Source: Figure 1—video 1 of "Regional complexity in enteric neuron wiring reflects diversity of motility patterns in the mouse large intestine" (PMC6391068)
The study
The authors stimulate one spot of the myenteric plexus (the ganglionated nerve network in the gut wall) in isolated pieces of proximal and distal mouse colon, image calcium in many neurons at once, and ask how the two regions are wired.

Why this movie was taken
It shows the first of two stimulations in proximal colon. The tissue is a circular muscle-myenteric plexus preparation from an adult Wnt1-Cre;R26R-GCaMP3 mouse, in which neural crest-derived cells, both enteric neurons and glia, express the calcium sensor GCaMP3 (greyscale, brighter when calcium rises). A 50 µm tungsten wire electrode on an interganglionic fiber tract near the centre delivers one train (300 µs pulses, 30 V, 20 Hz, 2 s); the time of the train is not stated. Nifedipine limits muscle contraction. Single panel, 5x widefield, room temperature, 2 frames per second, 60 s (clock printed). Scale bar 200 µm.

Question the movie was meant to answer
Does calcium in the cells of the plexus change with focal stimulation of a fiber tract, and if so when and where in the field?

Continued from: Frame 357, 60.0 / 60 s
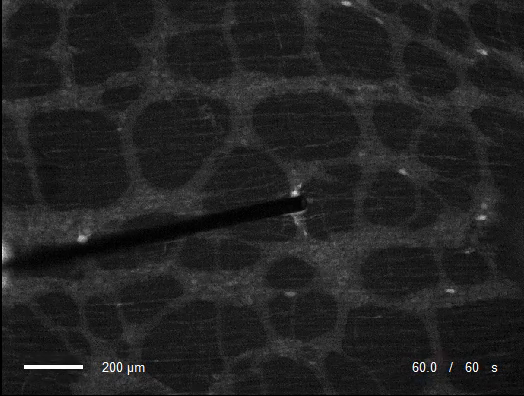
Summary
The myenteric plexus is a network of ganglia whose neurons signal along axons in interganglionic tracts and through synapses, controlling the gut muscle. It stayed at rest until a small calcium rise around the electrode at 10.0 s; the printed stimulus cue ran from 10.5 to 12.5 s. Calcium rose first and most strongly in the stimulated tract on both sides of the tip and its branches, with fine fibers along the circular muscle also brightening. By 11–11.5 s, selected neuronal somata were lit in ganglia up to about 1 mm away, near the field edge, probably through spike-driven calcium entry. Axons dimmed from 12.5 s. Most somata peaked by 13 s, lost half their rise by about 15.5 s and neared baseline by 21 s, but a minority peaked only at 14.5–17.5 s. One compact cell at the tract's junction with the lower ganglion rose late, from about 18 s, and peaked at 23–26 s. The wall contracted weakly twice, peaking near 14 s and 21–23 s. One cell in the lower ganglion was active by itself at about 41.5–52 s without visibly recruiting its neighbours. The plexus ended quiet, apart from a residual signal in the tract beside the tip.

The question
Yes: calcium rises with focal stimulation, and the movie shows when and where clearly. The network is flat at 0.5–9.5 s, apart from one brief single-spot flash. The tract rises slightly at 10.0 s and steeply at 10.5 s with the cue. Ganglionic somata across the field follow by 11.0–11.5 s, on both sides of the electrode, in separate bands and in patches; the number standing out is greatest at 12.0–12.5 s. At 15.5 s the densest bright group lies below the tip and most tracts have faded; 21–26 s and 60 s show recovery. The companion movie of a second train shows very similar timing and places. How activity spreads is only partly shown: antidromic and synaptic recruitment remain unseparated, and glia are not identified.

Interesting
1. Roughly one soma in ten peaks 2 s or more after the train, several in the bottom and lower-right ganglia about 500 µm away, and late cells recur at the same places after the second train. Slow excitatory synaptic drive is likely; trains of 20 pulses at 20 Hz produce slow excitatory potentials in mouse colon neurons (PMC9232139). Sure of the delay, unsure of the cause. Test: block fast nicotinic transmission with hexamethonium and see whether the late rise survives.

2. The compact cell's delayed rise also recurs with the second train. Enteric glia are smaller and tend to respond late and gradually (PMC5816811), so it may be a glial cell. Low to moderate confidence. Test: glial and neuronal markers in the same tissue afterwards. The nearby oval cell never responded.

3. The tract beside the tip ends brighter than it began, but at the start of the second-train movie most of that excess is gone. Recoverable calcium loading in axons or glia is therefore likelier than permanent injury. Test: lower voltage and a dye-exclusion stain.

4. The wall moved 30–40 µm at its upper edge and came back within a few seconds, then shortened by about 1% around the tip; both phases recur at the same times after the second train. This makes evoked contraction despite nifedipine much likelier than drift. Fairly sure. Test: tetrodotoxin or atropine.

